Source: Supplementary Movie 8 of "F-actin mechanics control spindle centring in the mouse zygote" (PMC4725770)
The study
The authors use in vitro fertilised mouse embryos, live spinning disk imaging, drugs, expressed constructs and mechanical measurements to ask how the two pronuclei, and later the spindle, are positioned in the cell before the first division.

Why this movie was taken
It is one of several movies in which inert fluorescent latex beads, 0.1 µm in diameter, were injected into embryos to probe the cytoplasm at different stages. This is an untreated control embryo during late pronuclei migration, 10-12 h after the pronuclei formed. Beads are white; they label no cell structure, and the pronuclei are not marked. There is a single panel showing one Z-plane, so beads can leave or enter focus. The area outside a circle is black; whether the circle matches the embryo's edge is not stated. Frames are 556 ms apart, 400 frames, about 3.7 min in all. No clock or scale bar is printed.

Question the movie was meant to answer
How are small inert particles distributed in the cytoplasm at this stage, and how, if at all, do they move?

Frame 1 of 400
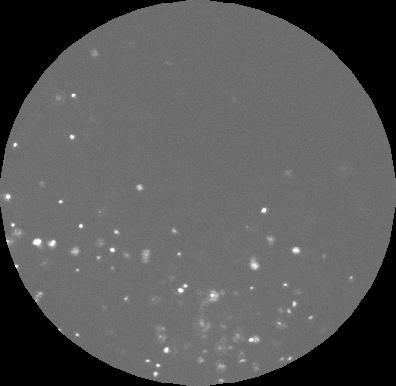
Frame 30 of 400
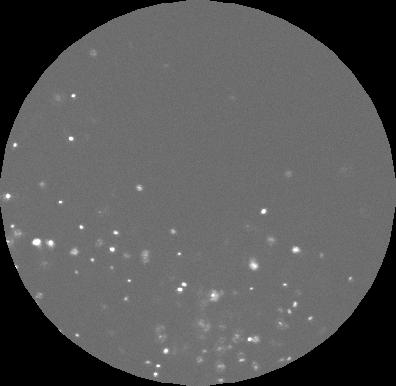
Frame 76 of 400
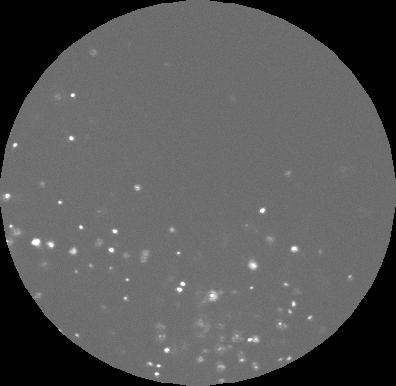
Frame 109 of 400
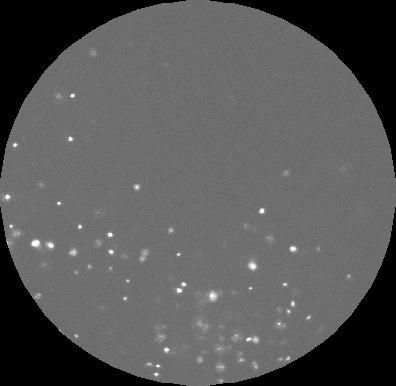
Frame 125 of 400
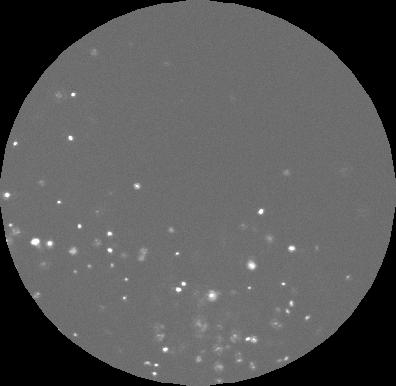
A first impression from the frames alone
One inert bead makes a straight, motor-like run, then stops and stays. Seen: about 7 s of near-straight travel past beads that hold still, sharpening into focus, then a lasting stop. Established: a 0.1 µm latex bead has no known motor or cargo role, and flow would carry its neighbours too. Inference: late-migration cytoplasm may still carry fast, sparse transport that a mean-displacement measurement averages away, with the bead stuck to a vesicle or hooked to a filament. The run comes only once, at the very start, so a late after-effect of injection or a local relaxation is possible. It is also the only clear run in about 3.7 min.

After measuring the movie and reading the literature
One injected bead darts straight, then stops
In one fertilised mouse egg, one tiny injected plastic bead travelled about 4 µm in a straight line in seven seconds while nearly all its neighbours stayed put, then stopped; what carried it was not tested.

The cause comes first because it is untested: no filament, vesicle or motor is labelled in the bead movies and no bead embryo was drug-treated, so no motor can be shown. What is shown is one event, 1 of 185 tracks, in 1 of 3 bead movies.

In the late pronuclear zygote most beads jiggle in place. One does not. A dim, out-of-focus bead near the lower left rests for four frames, travels in a line from frame 5 to 17, sharpens, and stops. Net travel is 24.2 px, straightness 0.97-0.98, squared displacement grows as time squared. With a scale inferred from the optics and supported by another movie's scale bar that is about 3.9 µm at 0.58 µm/s in projection. Drift is under half a pixel, and its steps in random directions never reproduce the distance. The observation stands.

In this movie the next straight movement is about a third as long. The early and mitotic movies have no straight 12-frame run over 10 px, although the method recovers 83-92% of synthetic in-focus runs. The early movie does have shorter hops, some over 10 px in 6 frames. One event cannot show a stage difference.

Several measurements cut against a clean motor story. Step size varies 3.7-fold within the run. A bead 10 µm ahead on the same line moved 1 µm the same way in the same frames, which partly meets the reader's own refuter; it is also the most restless bead. After stopping, the bead creeps about a micrometre. On the other side, 74 neighbours had a median displacement of zero and one almost on the path did not move.

The best reading, about 60%, is brief coupling to a motor-driven carrier; local contraction or flow is the main rival, about 23%. The speed is about three times the mean of the paper's actin foci and usual for microtubule motors, and zygotes have a dynamic microtubule network with dynein-driven movements. The run is tangential. The premise that latex beads cannot be cargo is weak: F8803 is, to my knowledge, carboxylate-modified, and such beads are recalled to ride microtubules.

The paper uses this movie for mean speed and lack of centring and describes no run; Figures 2 and 8 show no beads and the supplement text does not mention them. The nearest opened paper used the same beads in oocytes and analysed bias. The behaviour is of a familiar kind, seen once: low to moderate interest.

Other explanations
(a) Local flow, contraction or filament relaxation moving a narrow column of cytoplasm, about 23%. For: the bead 10 µm ahead moved the same way at the same time (one of the reader's own refuters, partly met). Against: a bead between them did not move (depth unknown), no other neighbour followed, and bead 2 is habitually restless. (b) Myosin-V/actin hitchhiking: counted within the 60%; slower on average. (c) After-effect of injection or start of imaging, about 10%: the run begins 2 s into the file and the injection delay is not stated; other beads are calm. (d) Tail of ordinary active diffusion, about 5%: disfavoured by direction shuffling and MSD, though the run was picked because it was extreme. (e) Tracking error, drift or splicing, about 2%: rejected for frames 5-17.

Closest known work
Nearest opened: PMC7054987 (passages): same group, same F8803 0.1 µm beads, mouse prophase I oocytes at 500 ms; reports size-dependent bias toward the centre. What is left as new: one long straight run and stop of a bead in a late-pronuclear zygote, not mentioned in the passages read. PMC7864974 (opened, passages): mouse zygote microtubule network and dynein move pronuclei and aMTOCs; a possible carrier, no bead tracking seen. PMC4725770 (source, opened): mean bead speeds only. Titles/abstracts only, not opened: PMC8396316 (nanoparticles made to recruit dynein), PMC7759381 (organelle bursts then halt in frog egg extract), PMC5364406 (quantum dots as passive and motor-driven probes). Classical saltatory motion of injected polystyrene beads (Beckerle 1984, marine-egg work) is recalled from memory; a title search did not return it, so it is a lead, not a test.

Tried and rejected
Drift and repeated frames. Detection threshold and linking. A first local-neighbour analysis returned nothing, apparently out of time, and was rewritten. Bead 2 as proof of a shared filament: found after the fact in the most mobile bead, suggestive only. Late-stage specificity: 1 event in 276 bead-min versus 0 in 396 and 0 in 243 cannot support it. Centripetal transport: rejected, the run is tangential. The longest unfiltered early track (18.4 px, straightness 0.76) was not checked by eye at its own frames and did not pass the stricter scan; a longer but curved early movement is therefore not excluded.

